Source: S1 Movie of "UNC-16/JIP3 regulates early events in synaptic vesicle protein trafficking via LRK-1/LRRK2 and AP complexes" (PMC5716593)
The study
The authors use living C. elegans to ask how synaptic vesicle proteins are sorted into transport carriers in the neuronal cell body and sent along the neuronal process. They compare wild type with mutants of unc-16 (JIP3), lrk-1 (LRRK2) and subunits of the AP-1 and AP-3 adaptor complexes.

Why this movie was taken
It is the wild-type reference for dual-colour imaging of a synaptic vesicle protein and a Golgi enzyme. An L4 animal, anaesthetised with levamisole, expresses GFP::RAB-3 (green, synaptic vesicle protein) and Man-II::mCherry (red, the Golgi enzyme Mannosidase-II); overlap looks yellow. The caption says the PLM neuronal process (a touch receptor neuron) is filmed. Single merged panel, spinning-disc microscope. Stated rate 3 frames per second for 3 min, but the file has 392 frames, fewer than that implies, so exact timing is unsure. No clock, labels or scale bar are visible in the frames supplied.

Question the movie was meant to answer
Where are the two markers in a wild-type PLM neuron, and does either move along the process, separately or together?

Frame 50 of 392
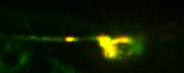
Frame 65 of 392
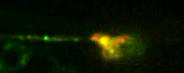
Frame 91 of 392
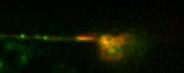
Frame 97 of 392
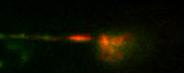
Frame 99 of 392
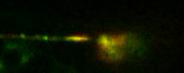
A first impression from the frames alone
Every large Mannosidase-II-rich carrier followed comes home. Seen: the first compartment (25-62), the detached tubule (released about 91-96, back by about 147-150) and the second carrier (released about 254-257, back by about 359) all end at the Golgi arm. Two of them were released during the movie and returned within it. Known: adaptor-dependent sorting should hold most Golgi enzyme in the cell body. Inference: wild-type neurons may limit enzyme loss by retrieving membrane after release as well as by sorting before it, with dynein the likely motor. Fusion is not resolved and the markers may be overexpressed.

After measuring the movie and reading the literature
Large Golgi pieces return to the cell body
In one normal worm neuron, all three large pieces of Golgi-like membrane seen out in the nerve fibre ended at the cell's Golgi, but smaller bits split from one of them moved outward, and chance movement could explain the returns.

Limits first. This is one cell. Whether the carriers fuse with the Golgi, whether dynein moves them, and how often this happens in wild type cannot be tested here. The test I could run, whether return exceeds chance, does not favour retrieval.

The movie is captioned as showing that the Golgi enzyme Man-II stays in the cell body of a wild-type touch neuron. It does not. Three large carriers bearing Man-II and RAB-3 lie in the proximal process, and 3 of 3 end at the Golgi arm. The red is genuine: when green fails, the first carrier's red mostly holds.

The first carrier begins distally and runs home by frame 62. The second is a tubule drawn out of the arm; the gap behind it reaches process baseline by 99-100, and it is in contact again by 141-142, just before focus is lost. The third detaches at 257 and returns in one run over 348-359, through a refocus that does not break its track. Thus 2 of 2 releases filmed ended in return.

Not all labelled membrane came back. Around 269-283 the third carrier sheds fragments that go outward. I first read a 34% fall in its red as enzyme loss; the carrier later regains its earlier brightness, so I withdraw the amount. The rise in arm red when the first carrier arrives (507) is barely above what the arm does unaided (up to 478), so retention is only suggested.

Would unbiased movement give this? A simple walk returns all three about 17% of the time, a persistent walk with assumed settings about 10%. Neither is excluded. The single unc-16 movie shows outward runs only, and one wild-type RAB-3 carrier in S3 runs soma-ward, but one movie per genotype is no comparison.

The cell may be unusual: the published wild-type Man-II kymograph is blank, co-transport is about 5-12% across Figs 1, 3, 4 and 5, and wild-type carriers are nearly all short. None of these plots shows direction or return. The idea is already in print: the authors invoke retention/retrieval and an organelle gatekeeper, and Man-II outposts moving both ways are known in flies.

Verdict: real round trips, two filmed in full; retrieval as their purpose is open. Photoconverting Man-II on a carrier, and scoring return in many wild-type and unc-16 cells against a random-walk expectation, would decide it.

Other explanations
1) Unbiased bidirectional motion next to the soma. For: probabilities above, reversals, outward fragments. Against: long final runs. About 45% as the whole reason that all three returned.
2) Overexpression, imaging or an atypical cell makes Golgi overflow. For: Fig 1d wild-type Man-II kymograph is blank; wild-type co-transport only about 5-12%; wild-type RAB-3 carriers almost all under 0.6 um, while C2 is about half the labelled soma width. Against: process does not bead or shrink. About 40% as a contributor.
3) Endosomes or lysosomes with some enzyme. For: SV-lysosomes in proximal PLM move mostly retrogradely (PMC11081264). Against: RAB-3 is almost absent from them (same call); colour ratio matches Golgi. About 15%.
4) Docking without mixing, or re-release: C2 emerges from the same arm about 13 frames after C1 arrives. Not excluded.
5) Bleed-through, drift, focus: under 3% for the tracks; focus does spoil the intensity readings.
6) Mislabelled genotype: S1 differs from Fig 1d wild type, but its mostly green static puncta differ from S2 also. Under 10%, untestable.

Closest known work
Nearest opened: PMC6028532 (fly): ManII outposts are kept out of axons, move both ways in dendrites, and dendritic cargo is said to be turned around in the cell body or proximal axon, citing Edwards 2013. Same: Golgi-enzyme carriers, reversal near the soma. Differs: no axonal release-and-return track in the passages read.
PMC8205063 (opened, fly dendrites): ManII outposts move both ways under dynein and kinesin, with JIP3 homologue Syd.
PMC5716593 (source, opened): proposes retention/retrieval, reports no wild-type round trip.
PMC11081264 (opened): same proximal PLM; carriers largely exclude MAN-II; SV-lysosomes mostly retrograde.
PMC8209480 (opened, rat): Golgi vesicles mobile in both directions near the soma.
PMC9682837 (abstract only): outposts form from somatic Golgi tubules. PMC13703833 (abstract only): Golgi enzymes retrieved from plasma membrane.
Edwards 2013 not opened.
Left as new: 2 filmed release-and-return trips of Man-II membrane in one wild-type worm neuron.

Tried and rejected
Withdrawn: 34% enzyme loss from C3; its brightness later returns to the earlier level. Downgraded: arm step as proof that C1 was kept; a no-arrival stretch gives up to 478 against 507. C3 arm step uninformative, already rising before arrival. Withdrawn: 80-90% as the single chance value; a persistent walk gives 53-59%. Whole-soma intensity as fusion test: abandoned (saturation, focus). Bleed-through and drift: rejected. Identity loss of C3 at refocus: rejected. Automatic edge trace of S4 failed; direction read from the kymograph.

